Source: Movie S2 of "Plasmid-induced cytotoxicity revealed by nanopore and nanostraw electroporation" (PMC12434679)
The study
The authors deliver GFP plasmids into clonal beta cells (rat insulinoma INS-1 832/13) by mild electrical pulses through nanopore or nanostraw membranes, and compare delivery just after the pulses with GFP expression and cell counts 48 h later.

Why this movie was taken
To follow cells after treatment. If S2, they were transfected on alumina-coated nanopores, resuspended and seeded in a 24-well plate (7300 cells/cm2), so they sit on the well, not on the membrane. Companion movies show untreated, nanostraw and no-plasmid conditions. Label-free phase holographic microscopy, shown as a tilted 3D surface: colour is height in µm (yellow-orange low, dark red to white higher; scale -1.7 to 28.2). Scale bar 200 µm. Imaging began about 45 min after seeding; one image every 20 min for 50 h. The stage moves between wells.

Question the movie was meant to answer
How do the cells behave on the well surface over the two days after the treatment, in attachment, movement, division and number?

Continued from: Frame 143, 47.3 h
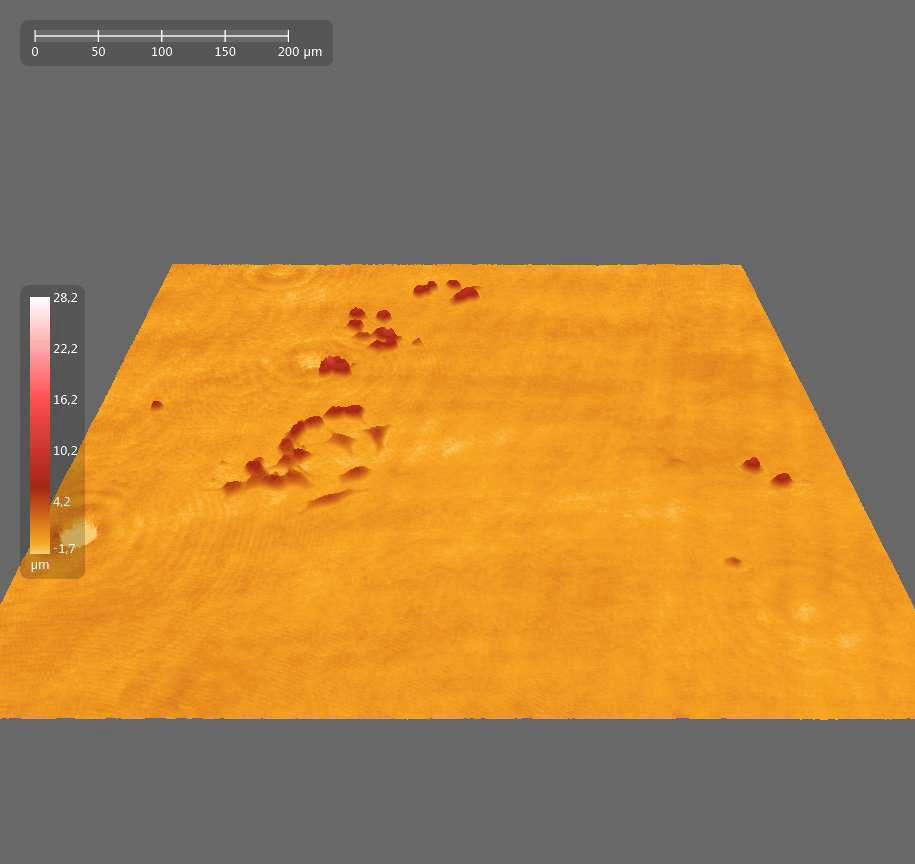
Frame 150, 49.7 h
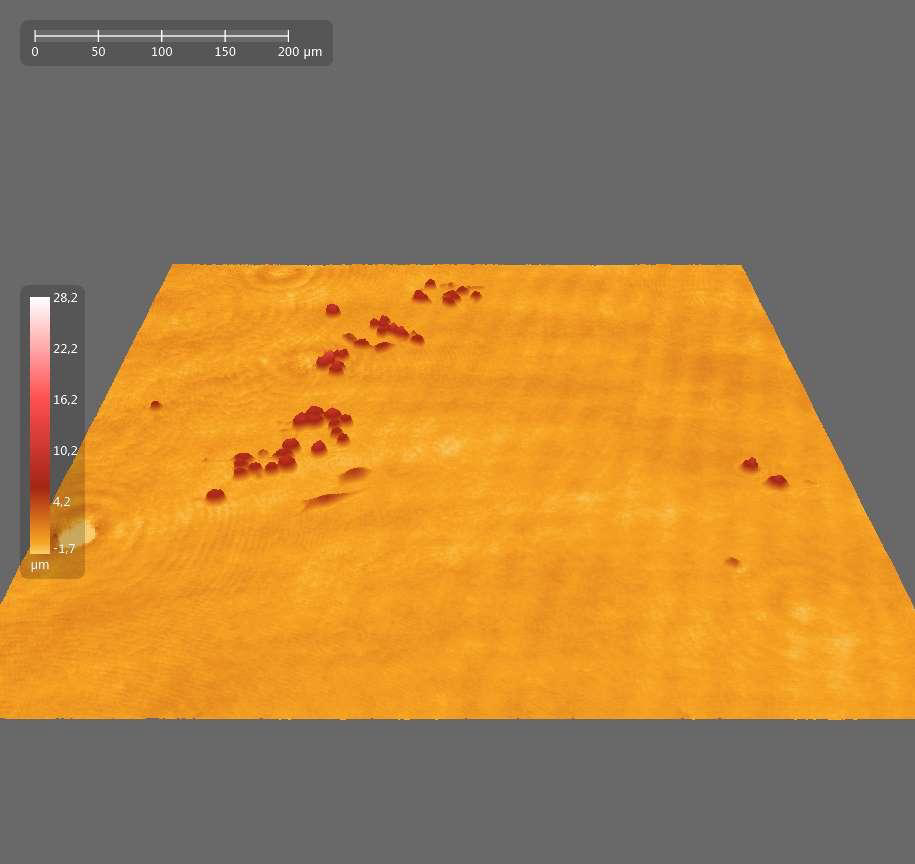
The front network collapses into rounded cells, ending the movie in contraction. Its ring changes little until 49.0 h. By 49.3 h the thin cells inside it and the branched cell draw up into small domes, and by 49.7 h the arch and chain have beaded into domes, with the outermost cell alone. So many cells rounding within 40 minutes cannot be mitosis alone; myosin contraction with release of integrin grip fits better, perhaps spreading by pulls through contacts. A disturbance from handling is possible, but two neighbouring spindles stay flat. Earlier rounded cells respread, so this need not be death.

Behind, the mound opens into lobes, then regathers into a peak above 10 µm. Farther back, one dome moves off while others line up, and the far-edge cells separate into about five.

Roughly thirty-five to forty bodies are now countable, against about fifteen at first. Division probably contributed, but unstacking and arriving cells did too, so proliferation is not measured. The side-edge pair, the likeliest daughters, remains anchored.

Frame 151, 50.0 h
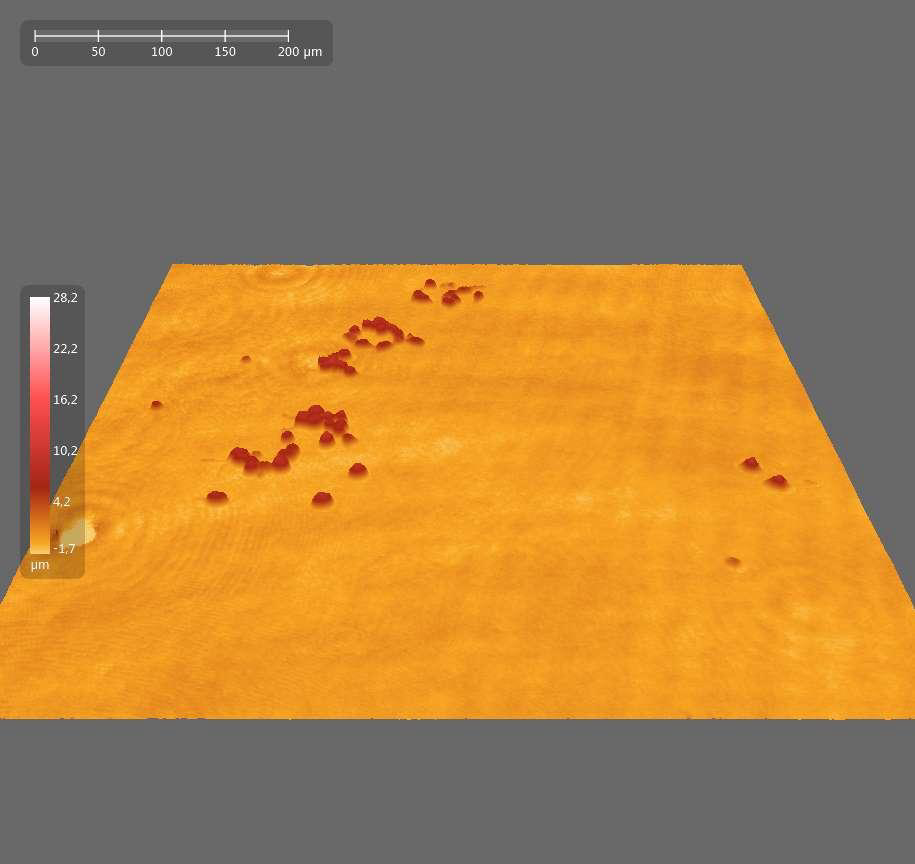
The front contraction now reaches the last spread cells: both spindles nearest the viewer pull in their long tapered ends and become steep domes within 20 minutes. Rapid loss of integrin grip under myosin tension fits best, and simultaneous mitosis in both is unlikely. I had used their flatness as evidence against a handling disturbance; that argument no longer holds, and because they stood apart from the chain, a shared local cue is now at least as likely as pulling through contacts. Low, tapered cells in the group farther back argue against a field-wide effect.

Contact also returns: the beaded outer chain closes into a continuous arc, so cadherin cohesion survives rounding. The mound behind sinks into a lower, branched body, consistent with unstacking. Farther back, cells bend into a ring, and the dome beside them disappears, either captured or carried off; a small body newly seen nearby is probably loose.

The side-edge pair holds its place. The movie ends with attached, motile cells, but whether the rounded ones would respread remains unknown.

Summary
INS-1 832/13 cells settle on the plastic and anchor through integrins. Whether they then spread or pile up probably depends on how actin protrusion and grip balance cadherin cohesion and myosin tension. At 0–1.3 h most cells were loose domes carried about by the medium; one clump and a few singles held. Aggregates tightened until about 4.3 h, with little spreading, and one anchored cell faded, probably dying. From 5–7 h the clump broadened, and by 13.7 h cells were opening out and crawling. From about 14 h onward, groups repeatedly separated, rejoined through thin processes, stacked into mounds above 10 µm and flattened again, usually within hours. Loose cells still joined late, most clearly at 22.0 h. The clearest division came at 28.0–30.3 h, when a lone spread cell rounded, became two lobes and ended as two anchored cells; other candidates (36.7–38.3 and 42.7–44.0 h) are less certain. Front cells formed rings and chains from 35.7 h, then rounded at 49.3–50.0 h. Countable bodies rose from about fifteen to thirty-five or more.

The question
The movie answers partly. Attachment and spreading are clear: cells are loose domes at 0.0 h, lasting attached groups by 7.3 h and spread, tapered cells by 27.7 h. Movement is also clear, mostly as crawling and exchange of neighbours within groups; drift dominates early. Division is supported chiefly by the side-edge cell, single and tapered at 27.7 h, rounded at 28.3 h, and a pair at 30.3, 38.3 and 50.0 h. Number is only suggestive: projected cell area stays nearly level to about 20 h, then rises more than twofold by 50 h, but unstacking, captured cells and loss contribute. The untreated companion field starts no fuller, yet its projected area rises earlier and ends nearly twice as large. That would fit slower recovery after treatment, but one field per condition cannot show it. Survival cannot be calculated, since disappearing cells may be alive. File order points to polycarbonate nanostraws, but with no label or GFP nothing can be attributed to electroporation.

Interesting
First, groups alternate between stacking and spreading. This could mean cadherin cohesion and substrate grip are nearly balanced. I am confident of the alternation, less of its cause. Laminin coating should favour spreading and integrin block stacking, while E-cadherin block or myosin inhibition could test the other side.

Second, front cells round almost together at 49.3–50.0 h, including two spindles apart from the chain. In other cells, partial loss of adhesion itself triggers actomyosin-driven rounding (PMC10165398), so a local loss of grip, a shared signal or handling could start it. Cells in the untreated companion movie stay spread at the same hours, which weakens a plate-wide cue if the wells were filmed together. The rounding is clear and its cause unknown. Longer imaging with calcium and myosin reporters, plus a temperature and stage log, would help.

Third, a small single body near the side edge opposite the likely daughters holds from about 5 to 50 h, without visibly spreading or dividing, while the cell across the field does both. It could be arrested, damaged or dead, or debris; I am unsure. Viability, nuclear and cell-cycle markers, compared with untreated cells, would tell.

